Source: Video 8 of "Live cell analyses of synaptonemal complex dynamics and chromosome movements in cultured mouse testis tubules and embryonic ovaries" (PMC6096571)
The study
The authors made transgenic mice expressing fluorescently tagged SYCP3, a protein of the chromosome axes (the lateral elements of the synaptonemal complex, which holds homologous chromosomes together in meiosis). They filmed living meiotic cells inside cultured pieces of testis tubule or embryonic ovary to study how chromosomes and their axes behave.

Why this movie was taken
It is one of five recordings, each following one chromosome pair (bivalent) in a spermatocyte at diplotene, a late stage of meiotic prophase. The mouse is Sycp3+/− and carries CSYCP (mCherry fused to the N-terminus of SYCP3). The single channel, white on black, shows CSYCP on the chromosome axes. This is a small single-panel view. The green arrowhead was added by the authors to mark the position they followed. One confocal plane, one frame every 30 s, 10 frames, 4 min 30 s in total; clock printed at the top. Tubules were kept at 33 °C. No scale bar is stated for the movie.

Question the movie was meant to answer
Does the arrangement of the two axes of the bivalent change at the marked position during the recording, and if so, where, in what direction and how steadily?

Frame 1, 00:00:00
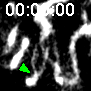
This spermatocyte is in diplotene, when homologous chromosomes let go of each other along most of their length. In mouse meiosis generally, each homolog is organised on a protein axis containing SYCP3. At pachytene, SYCP1 transverse filaments hold the two axes about 100 nm apart, so a synapsed pair looks like one thick line by light microscopy. At diplotene this central region comes apart and the axes separate, while crossovers and sister-chromatid cohesion keep the homologs joined. SYCP3 stays on the axes, so CSYCP can follow both synapsed and separated stretches, but it does not show SYCP1 directly.

The marked bivalent already appears partly desynapsed. Two thin, faint axes converge into a short, brighter stem that ends in an intense knob, and the arrowhead points near this fork. The stem is probably still synapsed, and the knob is probably a chromosome end, where SYCP3 is often enriched, though an axis turning along the optical direction would also look bright. Nearby axes range from thick, bright segments to thin strands, consistent with uneven separation across the nucleus.

The experiment asks whether the fork moves toward the end as the axes unzip, moves back as they close, or holds still. In a single plane, tilt or drift could mimic either change.

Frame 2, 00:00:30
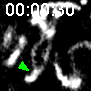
The marked bivalent keeps its partly desynapsed form, with no sign of the axes unzipping further toward the end in these 30 s. Its two thin axes still meet in a bright stem beside the arrowhead, and the fork lies as far from the stem's outer end as before or marginally farther. That could mean the axes closed a little at the fork, but the stem is no broader and slightly more of it may simply lie in the plane. The knob stands out less, yet the outer end remains the brightest part of the bivalent, which still fits local enrichment of SYCP3 at a chromosome end. The whole field has dimmed too, so this small loss does not show that the axis was tilted.

The separated axes are now easier to follow as a loop, converging again near a bright body at the far end. Homologs may be held together there by residual synapsis or a crossover, though an overlapping bivalent could look the same.

Neighbouring axes have dimmed, thinned or shifted by different amounts, so chromosomes are probably moving or tilting through the plane. A small fork change is therefore not yet convincing.

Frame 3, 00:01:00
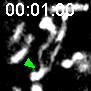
The homologs stay joined in the short stem and apart beyond it, so the fork has not clearly moved. The whole bivalent has shifted, and the neighbouring axes on the arrowhead side have moved in much the same direction, so this is probably displacement of the nucleus or tissue rather than unzipping. Relative to the stem's outer end, the fork sits about where it was or slightly closer, so the hint of closing at 30 s has not continued.

The separated axes are now sharper, probably because more of them lies in the plane. Their far ends pass close together but look distinct, one running into a thick bright body and the other through a bright segment. This weakens my earlier suggestion that the homologs are held together there; overlap may have made them look joined.

On the opposite side, a long axis and thin arc have given way to compact bodies and diffuse signal, and another bright body now lies just beyond the stem. Such abrupt changes suggest chromosomes tilting or crossing the plane, not axes being remodelled.

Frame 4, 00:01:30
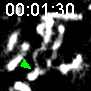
The separated homologs bow further apart beyond the stem, widening the loop by roughly half, but the fork itself has not convincingly moved. The bright stem is a little shorter, and the axis farther from the arrowhead meets it only through a faint patch, whereas at 1:00 it merged into the stem's broad inner end. That axis is broken into bright and faint pieces, so part of it has probably left the plane, which would make the join look more open than it is.

The far portions have come closer to the stem while the axes bowed. Flexible axes pushed together lengthwise would buckle like this, so chromosome movement could spread them without any SYCP1 being removed. A loop that tips lengthwise and also turns to face the viewer would look shorter and wider too, and one plane cannot separate the two. The stem shared the neighbours' sideways shift but not their larger movement toward the stem's end, so displacement of the whole nucleus does not explain everything.

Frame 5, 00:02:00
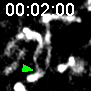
The homologs have swung back toward each other while still joined at the stem, so the wider spread at 1:30 was transient. The loop is narrow again and its axes run straighter and nearly parallel. This fits flexible axes straightening as compression eases, or a loop turning partly edge-on. The axis farther from the arrowhead moved most, pivoting near the fork.

That axis is now a continuous thread reaching the stem's dimmer inner part, which supports partial loss from the plane as the reason for its broken look at 1:30. Measured from the stem's outer end, the fork is about where it was. No re-zipping is shown, especially as the stem has also turned.

Beyond the loop, the axes pass close together, then diverge into separate bright segments, supporting separate far portions. The rods beside the arrowhead have faded to grainy signal, so chromosomes are still moving through the plane.

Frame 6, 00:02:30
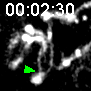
The homologs remain joined at the stem and apart beyond it, with no convincing progress in desynapsis. The stem is shorter and rounder, most simply because it has tilted out of the plane. The axis farther from the arrowhead now bends sharply and meets the stem's side rather than its inner tip. That could be slight opening at the fork, but the same tilt could produce it.

Beyond the loop, the thick bright body has resolved into two strands with separate bright ends, one reaching toward the farther axis. They may be two axes of one chromosome pair spreading or rotating into view, or overlapping bivalents. My reading of the far portions as simply separate is therefore less secure, because the axes could swap partners at this crossing.

The stem, the loop and the thick body shifted together by similar amounts, so the marked bivalent was mostly carried along as a unit during this interval. A neighbouring axis has reappeared as a long strand reaching near the bend, so other chromosomes are still moving into the plane; contact there is possible but unproven.

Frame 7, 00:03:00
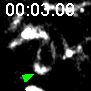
The stem has become a bright V, with one arm leading toward each thin axis and the two joined only near the outer tip, the first clear sign of the homologs separating within the stem. The joined part is less than half as long as at any earlier time, and the change took a single 30 s step. Residual synapsis there may have given way, which would make the slight opening I doubted at 2:30 more credible. A stem turning as the bivalent shifted could also reveal two ends that already lay side by side, so the split alone does not date their separation. The arms remain far brighter than the separated axes, as expected if CSYCP is concentrated near a chromosome end; in other mouse diplotene spermatocytes SYCP3 is enriched at the centromeric ends (PMC3386176).

The stem and most neighbours moved the same way, toward the far portions, but the thick body there moved less. The loop is therefore shorter and somewhat wider, though less so than at 1:30, and compression may be helping to part the axes. That body's two strands have merged or now overlap, and the farther axis has lost its visible link beyond the loop, so partner identity there remains unresolved.

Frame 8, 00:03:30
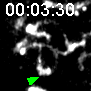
The split within the stem has persisted for a second frame, so it is not a momentary flicker, but it goes no deeper toward the outer end. The V has opened into a broader angle, its two bright arms further apart but joined by an outer bridge beside the arrowhead that is nearly as bright as they are. The last contact therefore holds, whether by residual synapsis or a nearby crossover. Persistence favours real separation, although a bivalent that had turned and stayed turned would look the same. The arm on the farther axis now ends in a compact knob, and that axis has faded to a dotted trace, so it has probably tilted out of the plane; some of the widening may come from that rotation.

Beyond the loop, the nearer axis now runs into a thin strand linking bright bodies on both sides. The two axes may diverge along it, or another chromosome may cross them. The thick body has pulled clear and shows two strands again, so its apparent link to the nearer axis at 3:00 was probably overlap. Most chromosomes shifted the same way sideways, but unequally along the loop, so nuclear displacement is combined with individual movement.

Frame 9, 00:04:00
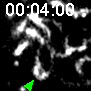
The homologs remain split within the stem for a third frame, and the gap between them reaches marginally closer to the outer end. The broad angle has become a rounded U: its arms have drawn slightly closer together than at 3:30, but the bridge beside the arrowhead is dimmer and narrower. The contact there may be giving way, although a bridge tilted out of the plane would also dim. Both arms remain much brighter than the loop axes, so concentration of SYCP3 near the chromosome end is still the simplest reading, and the smaller knob on the farther arm probably reflects tilt.

The loop beyond has narrowed while the stem stayed open, so this separation need not be driven by lateral bowing. The strand that crossed the loop's far end has broken up, and the thick body's two strands now point toward the two loop axes with only faint links. They may be continuous, but partner identity remains unresolved. The stem and the bodies on the farther side shifted similarly, consistent with shared nuclear displacement.

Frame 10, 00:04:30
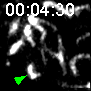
The homologs still appear joined at the outer end, where the bridge that dimmed at 4:00 is bright again, so that dimming was probably tilt rather than contact being lost. The U has become a bright hook, with a strong nearer arm running into a bright base and the farther arm reduced to a faint stub. The inner side remains open, but with the farther arm largely out of the plane, this frame cannot show further unzipping or rule out slight re-closure near the tip.

The loop axes have largely lost their visible links to the stem. The thick body's two strands have spread apart, one pointing toward the nearer arm and the other continuing faintly toward the stub. This favours their being the two homologs' far portions, though a crossing strand leaves that unproven.

Across the movie, the fork kept roughly the same distance from the outer end until 2:30, lay much nearer to it at 3:00, then showed no clear further advance. Local separation is likely, but neither steady nor complete, and a turn of the bivalent at that step is not excluded.

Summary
In mouse diplotene generally, SYCP1 filaments that joined homologous chromosomes come apart, while crossovers and cohesion keep the pair linked. CSYCP labels the SYCP3-containing axes, so axis separation is visible, but SYCP1 loss is not. The marked bivalent was partly desynapsed from 0:00, with two thin axes converging on a bright, probably still synapsed stem near one end. Until 2:30 the fork kept roughly the same distance from the stem's outer end. The axes bowed apart at 1:30 and straightened by 2:00, either because flexible axes buckled and relaxed or because the loop turned in view. At 3:00 the stem appeared as two bright arms joined only near the outer tip. The split was widest at 3:30 and persisted at 4:00. By 4:30 a bright hook with a stub remained, so the homologs still appeared joined there. Neighbouring axes shifted, appeared and vanished throughout, consistent with displacement of the nucleus combined with individual chromosomes moving through the plane. In other live mouse spermatocytes, telomere movement and nuclear rotation decline by diplotene (PMC4263375), so tissue drift or focus change may contribute.

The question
The movie answers this partly. The arrangement did change at the marked position: the axes probably separated within the stem, moving the fork toward its outer end. Compare the compact stem at 1:00 and 2:30 with the two arms at 3:00, 3:30 and 4:00. The change was not steady. Before 2:30 there was no net movement; between 2:30 and 3:00 the joined part fell to roughly 40% of its earlier length in one step; afterwards the arms splayed and drew in again, with no clear further advance. At 4:30 the farther arm was mostly out of view, so slight re-closure cannot be excluded. Three successive split frames rule out a flicker and favour real opening, but the step came as the bivalent shifted, and a lasting turn could have exposed an older gap. In another bivalent recorded in the same way, the bright end split within 30 s and a single stem was visible again later, so a split here need not be permanent. No physical rate can be given without a scale.

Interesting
1. The stem's arms stayed much brighter than the thin axes after splitting (3:00 to 4:00), so axis pairing alone does not explain the brightness. Many axes in the companion diplotene recordings also end in bright knobs, and other mouse work finds SYCP3 accumulating at axis ends in diplotene (PMC4263375), especially centromeric ones (PMC3386176). Centromeres there also stay paired, with SYCP1 retained after it leaves the arms (PMC3386160). A centromeric end would therefore explain both the brightness and the lasting contact. Confidence is fairly high for enrichment and low for centromere identity. Co-imaging centromere and telomere markers, then fixing the same cell for SYCP1, would test it.

2. The loop widened and straightened within 30 s steps (1:00 to 2:00), before the stem split. Chromosome movement may flex, and perhaps strain, axes that are still joined. Confidence is moderate to low for flexing, because a turning loop could look similar, and low for forced unzipping, because the stem stayed open when the loop narrowed at 4:00. Faster three-dimensional imaging with and without cytoskeletal inhibitors would help.

3. Separated axes had alternating bright and faint stretches (1:30, 3:30). SYCP3 may be unevenly retained or the axis locally compacted, possibly influenced by the tag or Sycp3+/− background. Confidence is low because tilt looks similar. Volume imaging alongside a cohesin marker, and comparison with untagged SYCP3, could distinguish these.

